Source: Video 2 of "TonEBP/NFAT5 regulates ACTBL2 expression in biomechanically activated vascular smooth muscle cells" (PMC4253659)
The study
The authors culture smooth muscle cells freshly isolated from human umbilical cord arteries (HUASMCs). They study how the cells respond to mechanical stretch, and use siRNA to lower NFAT5 or ACTBL2, the gene encoding the cytoskeletal protein kappa-actin.

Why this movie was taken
It is one of two time-lapse videos cited together for the ACTBL2 silencing experiment, to look at the movement of individual cells. The caption does not give the treatment. By file order this is probably the ACTBL2 siRNA video, with Video 1 the control, but this is not confirmed and it could be the control. It is a single greyscale view that appears to be transmitted light, with no fluorescent marker apparent. The file has 153 frames of 720 by 576 pixels. The frame interval, total duration and scale are not stated, and no clock or scale bar is visible in the first and last frames.

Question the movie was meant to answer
How do individual cells change shape and position over time, and does lowering ACTBL2 alter their movement or its direction?

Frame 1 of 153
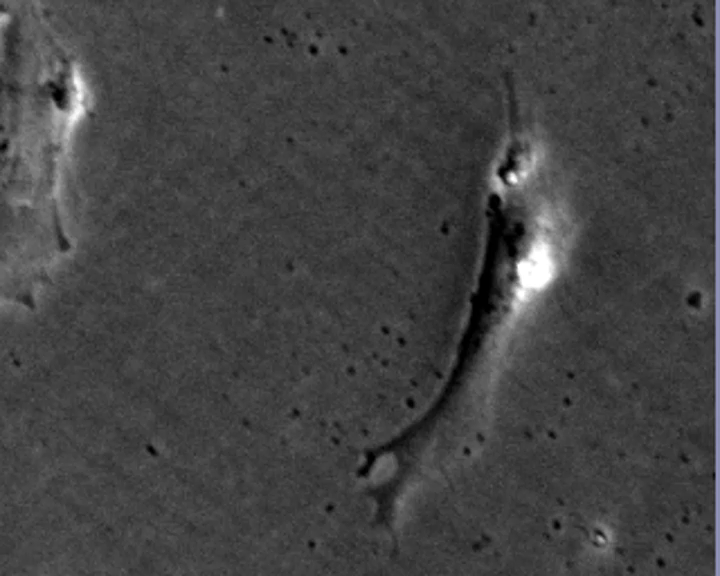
These are smooth muscle cells from the umbilical artery wall, where they normally lie packed in matrix and contract to set vessel diameter. In sparse culture such cells commonly shift toward a migratory state: actin polymerisation pushes a thin lamella forward, integrin adhesions grip the substrate, and actomyosin pulls the body along and peels off the rear. The experiment asks whether this cycle, or its direction, depends on kappa-actin, an actin isoform encoded by ACTBL2. This cell may have been depleted of it, but the treatment is unconfirmed.

The main cell is already attached and strongly polarised into a long spindle, isolated on open substrate. Its thickest, most refractile part, probably housing the nucleus and crowded organelles, sits toward the upper end, which tapers into a thin process resembling a trailing tail or retraction fibre. The opposite end thins and forks into small points, probably adhesion sites, and could be the front. The smooth concave side suggests tensioned actin cables strung between anchored ends. The neighbour at the left edge is broader and flatter, with pointed corners joined by inward-curving margins, also consistent with contractile tension between adhesions. One frame cannot reveal which end leads; that needs movement.

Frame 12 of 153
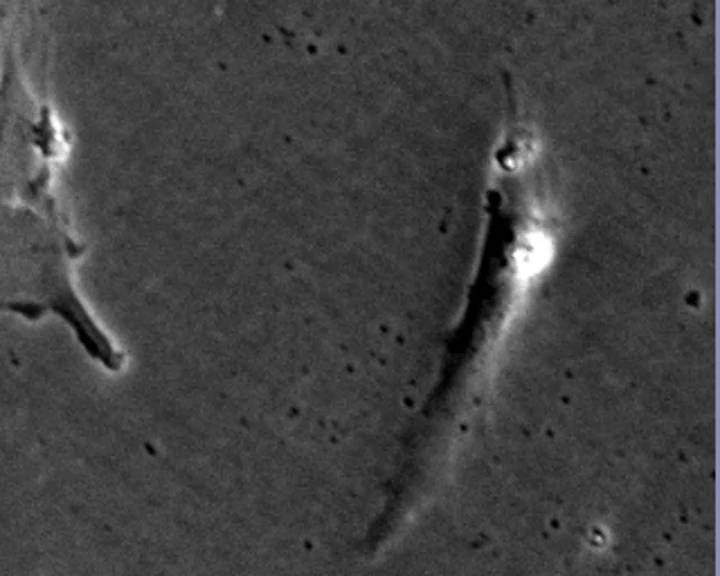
Both cells remodel their adhesions, but the neighbour at the left edge changes more. Between frames 3 and 5 its lower margin sends out a stout process, which then lengthens little and persists with a blunt, refractile tip. Rapid extension followed by a stall suggests a burst of actin assembly that was then held by adhesion or balanced by membrane tension. The neighbour's dense, refractile region moves toward this process while fine strands stretch out behind it, as expected if actomyosin is drawing the cell body toward a new front.

The main cell gives up its side prong by frame 3 and gathers its forked end into one narrow tip. Its curved side straightens and the thin sheet opposite narrows, probably because losing that anchor redistributed the tension. Its body shifts slightly toward the thin upper process, which barely moves, so my tentative reading of that process as the tail is now less secure. The cell has reshaped itself far more than it has travelled.

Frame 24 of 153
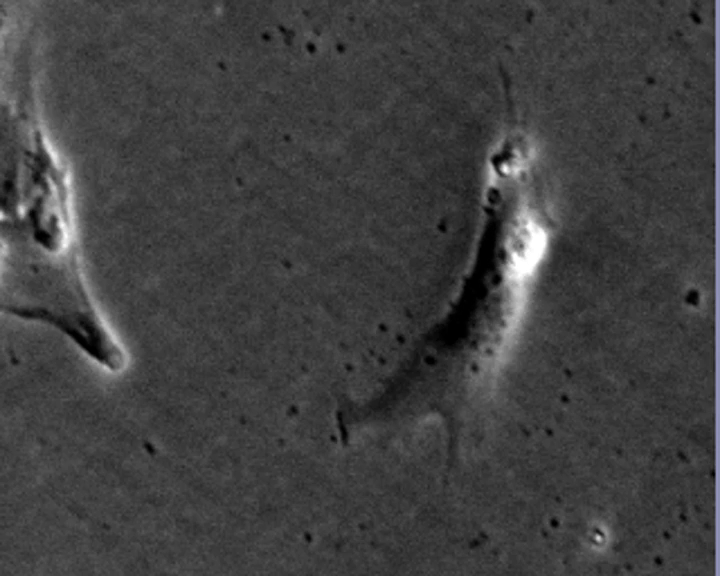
The main cell swaps one front for another at its lower end. Its long tip holds until about frame 16, then draws back through frame 22, while small points sprout from its flank by frame 18. These spread into a ragged fan, and by frame 24 the end is two-pronged, with a concave margin between the prongs and the larger one turned toward the neighbour. Probably the old tip's adhesions failed under actomyosin pull while actin polymerisation pushed out new protrusions nearby; adhesions at the prongs would explain the concave edge. The upper process stays put and the body hardly advances, so the lower end is the exploratory one, which again favours the upper process as the tail. The cell has turned its protrusions without yet migrating.

The neighbour does move its contents: its dense region advances steadily toward the process while that tip stays nearly fixed and its outer margin smooths. This supports the idea that the process became a lasting anchor for hauling the body forward.

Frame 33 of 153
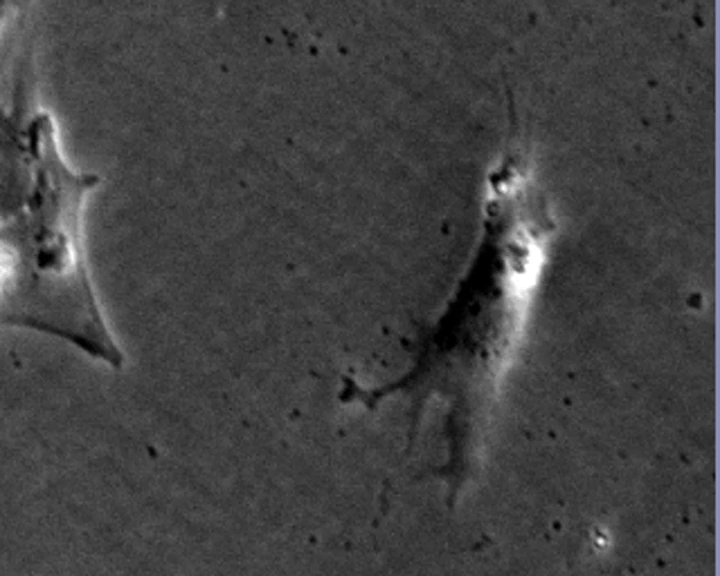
The main cell now begins to move its body, and its two front prongs part ways. The prong facing the neighbour splays into small points through frame 29, then collapses to a knobbed tip on a thin stalk. The other prong lengthens and thickens into the broader extension. Probably actin assembly and adhesion now favour the second prong, while tension draws cytoplasm out of the first. Fine strands between them may be retraction fibres or slender protrusions. The refractile body shifts modestly toward this end, leaving thin strands beside the upper process, whose tip lags. This strengthens the reading of that process as the tail.

The neighbour builds a new projection on its open flank: a slight bump at frame 27, a rounded lobe at 29, then a narrow spike by 31 that persists. The margin below it bows inward, as if tensioned between the spike and the older process, so the spike has probably adhered. The older process's blunt tip sharpens with little displacement, consistent with thinning while still anchored.

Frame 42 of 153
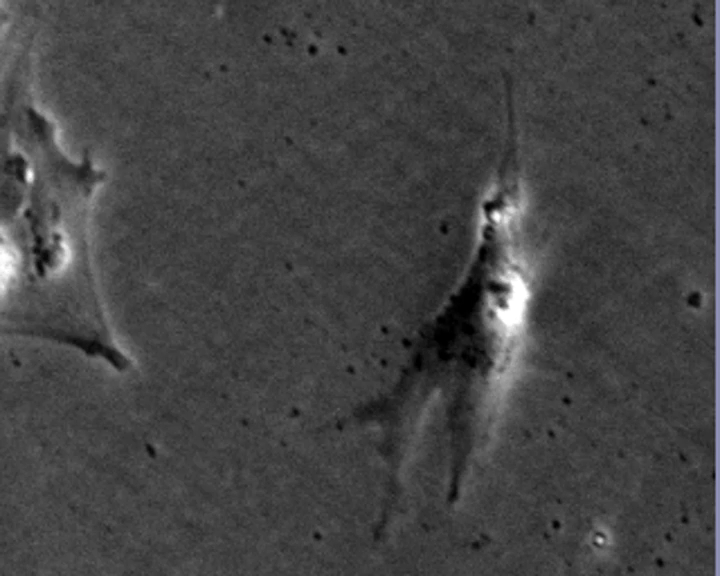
The main cell finally releases the prong facing its neighbour and quickly rebuilds that side. The prong's tip rounds up and turns refractile by frame 35, then its stalk collapses into the body by 37, as expected if adhesion failed and actomyosin recoiled the unanchored process. By 39 a new protrusion grows from the same flank, and by 42 it is a pointed fan. Local actin assembly therefore restarted soon after the recoil, perhaps using recovered membrane.

The faint strand between the prongs thickens into a second long extension, so it was a usable protrusion, or a retraction fibre refilled with cytoplasm. The other prong narrows with its tip nearly fixed, so it is now more an anchor than the favoured growing front I suggested.

The body keeps advancing toward this end while the upper process's tip stays put and its thin shaft lengthens, strong evidence of a trailing tail. Small points on the upper flank also withdraw by 42.

The neighbour's spike splits into several points but stays in place, and its older process extends slightly.

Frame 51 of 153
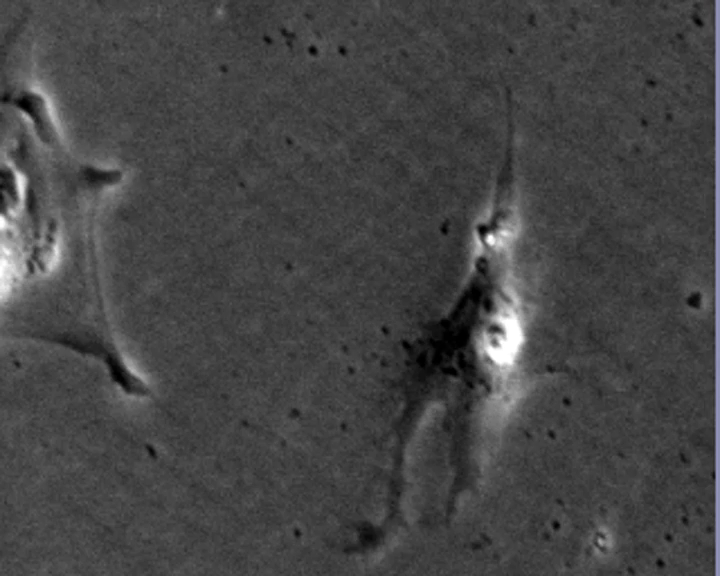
The main cell keeps hauling its body toward the forked end, but its side fan fails again. The fan narrows to a point by frame 45, becomes a blunt knob at 47 and has merged into the flank by 51. Protrusion restarts readily there but does not last, probably because adhesions fail to mature or the two long extensions carry most of the tension. One of these turns toward the neighbour by 47, then broadens into a dark foot by 51, consistent with new actin assembly and adhesion; the other extends slightly and its tip turns ragged. A fine strand also appears on the opposite flank. The tail tip now shifts a little toward the body, perhaps the first slippage of its rear adhesions.

The neighbour's spike rounds up at 45, splays again by 47 and points outward by 51, so its edge fluctuates from a stable base. Its older process lengthens further, while a dense ridge, possibly a ruffle, builds on the upper flank.

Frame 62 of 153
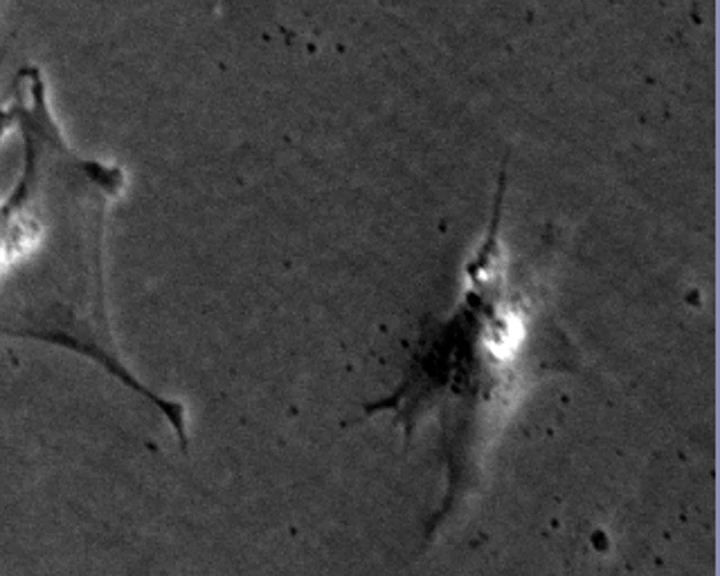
The main cell now pulls in its rear while its front is rebuilt again. The tail tip, which had only begun to slip, withdraws clearly from about frame 55, and the small refractile cluster at its base moves toward the body. The brightest part of the body hardly advances, so the cell shortens more than it travels, as expected if rear adhesions yield to actomyosin pull.

The dark foot I read as a new adhesion did not hold: it rounds up by 55, and its extension shortens through 58. The stub sprouts branched points toward the neighbour by 60–62, so actin assembly restarts without full collapse. The other extension lengthens slightly and becomes the main front, while the opposite flank's strand widens into a faint web, probably a thin lamella.

The neighbour's older process keeps elongating and its tip spreads. The suspected ruffle on its upper flank grows into a forked protrusion, making it more likely a protrusive edge. An inward-curving margin now bounds a gap beside it, suggesting tension between anchors.

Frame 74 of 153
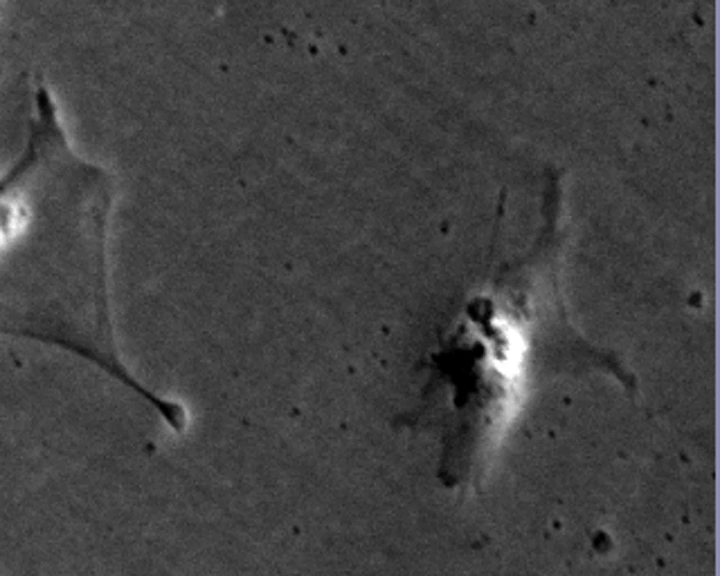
The main cell loses its main front while it builds two new arms elsewhere. The front lengthens until its tip leaves the view at about frame 66, so its greatest reach is unknown. The broad base advances behind the thin tip at 69–70. The tip is back in view at 71, snaps back by 72 and leaves a blunt, knobbed end by 74. So abrupt a loss after slow growth fits front adhesions giving way under actomyosin tension. The branched points facing the neighbour have shrunk by 68, and a small new prong starts on that side at 74.

The thin lamella on the opposite flank sends out one arm beside the old tail from about 65 and another away from the neighbour from 68. Both lengthen before the old front recoils, so recoil did not trigger them, though falling tension may help them persist. The tail thins to a strand with its tip held, while the refractile cluster at its base closes on the brightest part of the body, which moves much less. The cell is therefore gathering in its rear rather than yet following either new arm.

The neighbour's forked protrusion becomes a single spike by 64–65 and its side spike flattens by 70. Its dense region backs away from the older process, whose tip rounds up by 74, possibly as its anchorage weakens.

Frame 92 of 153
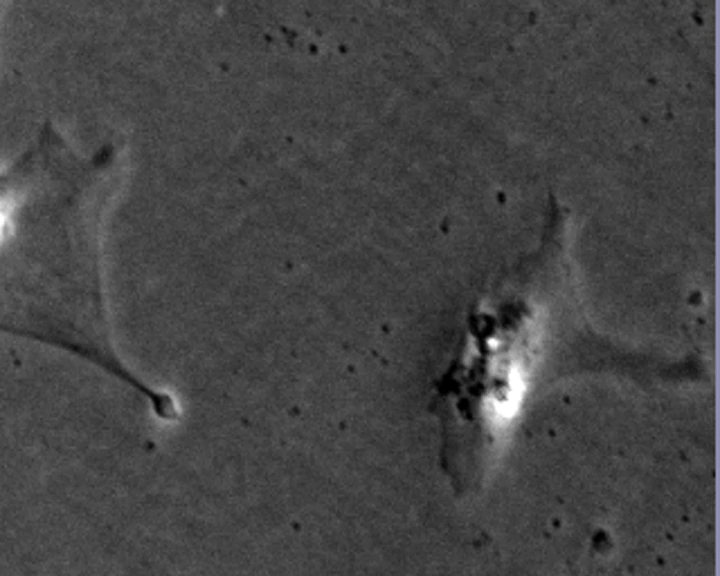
The main cell builds up the arm that points away from its neighbour, but its contents keep moving the old way. That arm thickens at frame 77, extends quickly to about 83, then gains little length while its shaft broadens through 92. This fits a burst of actin-driven protrusion, then probably adhesion and cytoplasmic filling. The upper arm reaches furthest at about 83, draws back abruptly by 85, sends out a thin prong by 86 and is short and forked by 90–92, so it is losing ground for now.

The brightest, thickest part of the body slides toward the blunt former front, mostly after 80, and the refractile cluster behind it shifts the same way, while the outline of that end barely changes. Cytoplasm, and possibly the nucleus, is probably being repositioned inside a nearly fixed outline. Neither new arm has yet redirected the body.

The old tail's strand is gone by 78, but a dark speck stays where its tip was, perhaps membrane torn off at a firm adhesion. Facing the neighbour, the small prong is well formed by 75, lasts to 81 and is lost by 83.

The neighbour's upper spike shortens and its older process slowly retracts with a rounded tip, supporting weakened anchorage. Its dense region slips mostly out of view as a new corner protrudes on the upper flank.

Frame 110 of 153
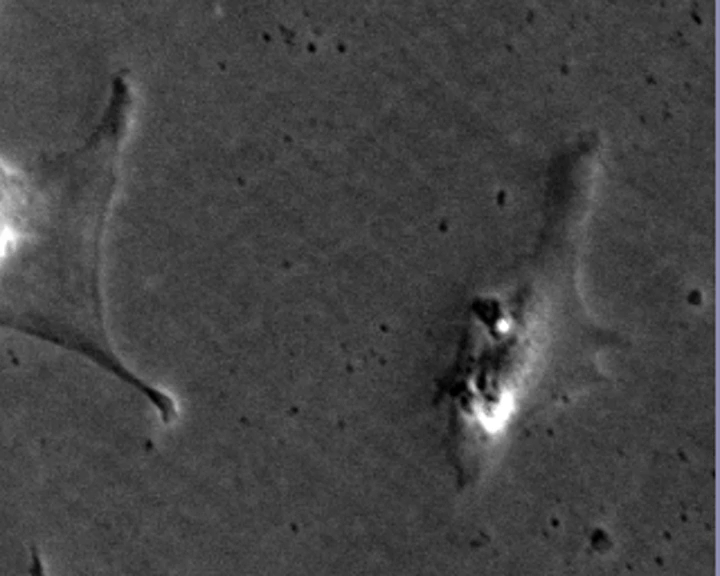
The main cell shifts its front: the arm pointing away from its neighbour fails and the upper arm takes over. The side arm first stretches past the edge of view by frames 94–95, thins by 101, then shortens sharply from 104 through 107, leaving two small points around a notch at 110. Thinning before rapid withdrawal fits a loaded arm whose tip adhesions gave way to actomyosin pull. The upper arm lengthens by 98, before this collapse, and again after 104, becoming broad and blunt-ended by 110. The recoil therefore did not start its growth, but may have freed membrane or eased tension for the second advance. The brightest part of the body edges a little further toward the original front until about 104 and then stops, so it follows neither arm.

The neighbour's upper corner grows into a long process, and more of its dense region returns to view. Its older process sprouts a thin extension at 101 that lengthens to 105–106, then draws back and merges into a short pointed tip by 110. That tip, which seemed to be losing anchorage, can still protrude, but this extension does not hold. A third cell's tip probably enters below it.

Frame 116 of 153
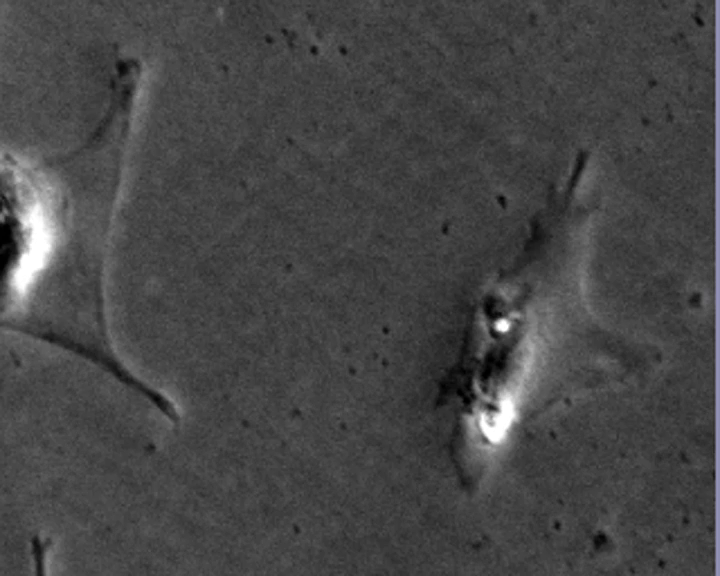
The main cell shifts its protrusion back to the flank it had just lost. The upper arm first pushes out a thin point, reaching furthest around frame 112. It then shortens and narrows to a dark spike by 116, its inner edge ragged, as expected if the tip's adhesions slip and cytoplasm drains out. My reading that this arm had taken over was premature. Meanwhile one of the two points left by the collapsed side arm stretches into a thin filament by 113, then broadens into a fan by 116. Probably a slender, actin-rich protrusion found a foothold and a lamella filled in behind it. Regrowth begins before the upper arm clearly shrinks, so the fronts compete rather than strictly alternate. The body stays put.

The neighbour does translocate its contents: its dense region advances steadily into view, toward the taut margin between its two processes. Both tips hold, the upper one edging outward, suggesting the cell body is being hauled between two anchors.

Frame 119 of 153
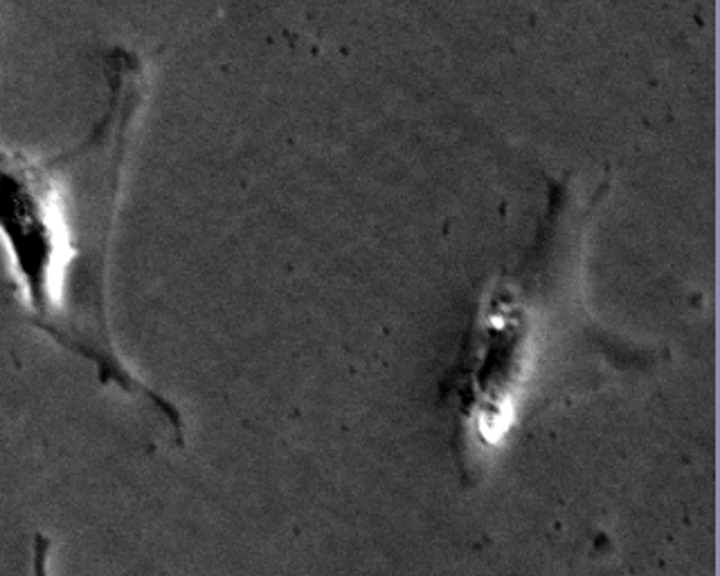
The neighbour keeps hauling its body between its two anchors while both ends protrude again. Its dense region edges further into view and part of its trailing side appears by frame 118, so the thick body, not just its leading face, is probably moving. The sharper halo may mean it is also becoming taller and narrower under tension. The lower process lengthens slightly and its tip bends by 118, when small knobs sprout from its flank and persist. These look like local actin-driven protrusions along an otherwise taut edge. The upper tip sends out a point at 117 and spreads into a small fan by 119.

The main cell's upper arm replaces its single spike with several points by 117, then two prongs around a concave edge by 118, so its retreat has paused. The side fan narrows into one dark arm with its tip held, probably because only one adhesion site survived. The body stays put, still with two competing fronts.

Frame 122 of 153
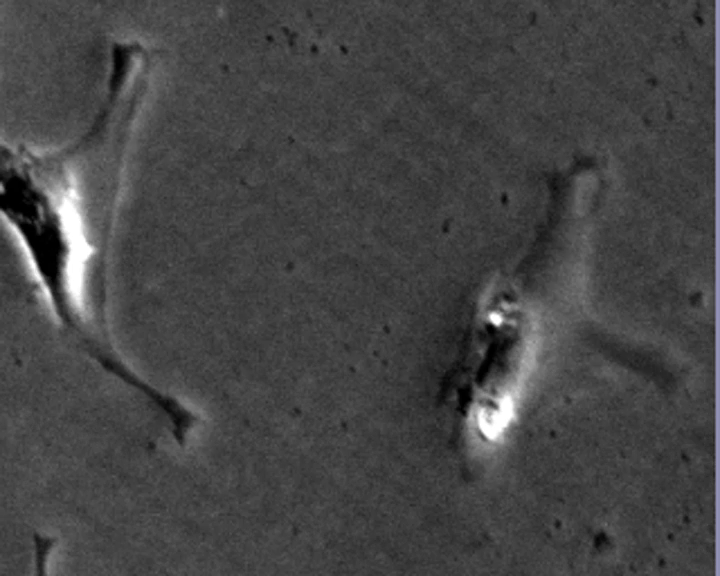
The neighbour keeps hauling its thick body into the space behind its leading margin and toward its lower process. The dense region advances steadily while the taut margin barely shifts, so the thin sheet between them narrows. This fits actomyosin contraction pulling the body against held anchors. Both anchors are renewed meanwhile: the lower tip splays into a small triangular foot at frame 120 that persists, and the upper tip gathers into a broad, flat-ended foot by 121, probably through new actin assembly and adhesion. The flank knobs I said persisted shrink at 120 and are gone by 122, leaving a straighter process, so they were transient and were probably resorbed as tension rose.

The main cell fills the concave edge between its upper prongs, bridging it by 121 and forming a blunt end by 122, as expected of a lamella spreading between two footholds. Its side arm frays at the tip by 120 and ends slightly longer and straighter, so that tip still protrudes. With both fronts active, its body stays put.

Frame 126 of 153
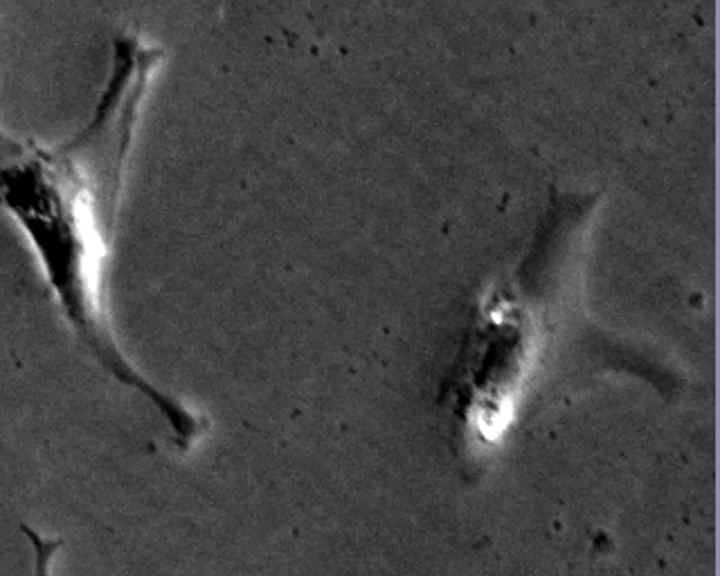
The neighbour's body now catches up with its leading margin. Its dense region keeps advancing against a nearly fixed edge, and by frames 125–126 its halo meets the middle of that margin, so little thin sheet remains there. Further travel probably requires the margin itself to protrude or slip. Both anchors stay active: the upper foot splays into two points and edges outward by 126, while the lower foot narrows at 124 and respreads with a small lobe, as expected if actin assembly renews adhesions under continued pull.

The main cell loses the blunt end it had just built. The upper arm's tip gathers into a dark knob at 123–124, then withdraws abruptly by 125, leaving two corners around a concave edge. The lamella's leading adhesions probably failed while footholds farther back held. The side arm keeps its reach, so the body again stays put.

The third cell's tip, already forked, spreads its two points wider by 126, suggesting renewed protrusion.

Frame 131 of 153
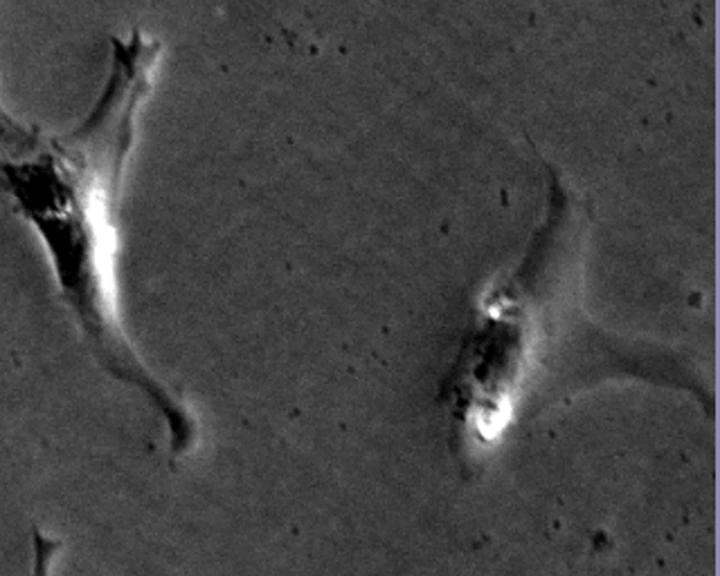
The main cell rebuilds both competing fronts without moving its body. Its side arm lengthens quickly, reaches the edge of view by frame 128, then thickens and bends. Its base broadens into a sheet bordered by a smooth inward-curving margin, as expected if a gripping tip lets cytoplasm and lamella fill in under tension. Meanwhile the upper arm loses its outer corner by 128. The surviving corner grows into a curved spike at 130 and sends out a hair-thin filament by 131, probably a slender actin-rich protrusion on new substrate.

The neighbour's thick body keeps advancing, and its halo now covers the middle of the former leading margin and bulges slightly beyond it. That edge is therefore yielding, rather than only being caught up by the body. The halo's leading edge now moves at about half its earlier pace, as expected if the taut margin resists and must itself be pushed or released. The upper foot breaks into several points and its outer margin becomes uneven. The lower foot puts out a small hooked lobe at 129, loses it by 131 and ends narrower, so that anchor is still remodelling.

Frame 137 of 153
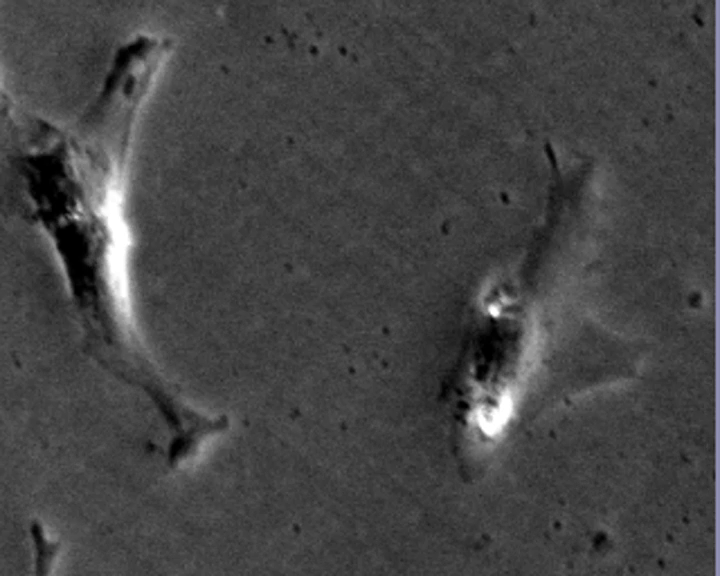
The main cell loses its side arm again, and protrusion strengthens in the upper arm. The side arm's tip comes back into view by frame 133 and withdraws as a blunt, thick end through 135. It then flattens into a pale triangular sheet with inward-curving edges by 137. Its tip adhesions probably slipped under actomyosin pull, while the remaining footholds kept the base spread as cytoplasm drained toward the body. The grip I inferred from its thickening therefore did not last. In the upper arm, the hair-thin filament gives way to a short, dark spike, and the outer corner returns, so by 137 the end is broad and two-pronged. The body still does not follow.

The neighbour keeps translocating: its dense body and halo advance together, so its leading margin is clearly moving too. Its lower foot grows a side point at 134 that fills into a triangular foot by 137, and the upper foot's points merge into a blunt end, probably as lamella spreads between them. Renewed anchorage at both ends would let contraction keep hauling the body forward.

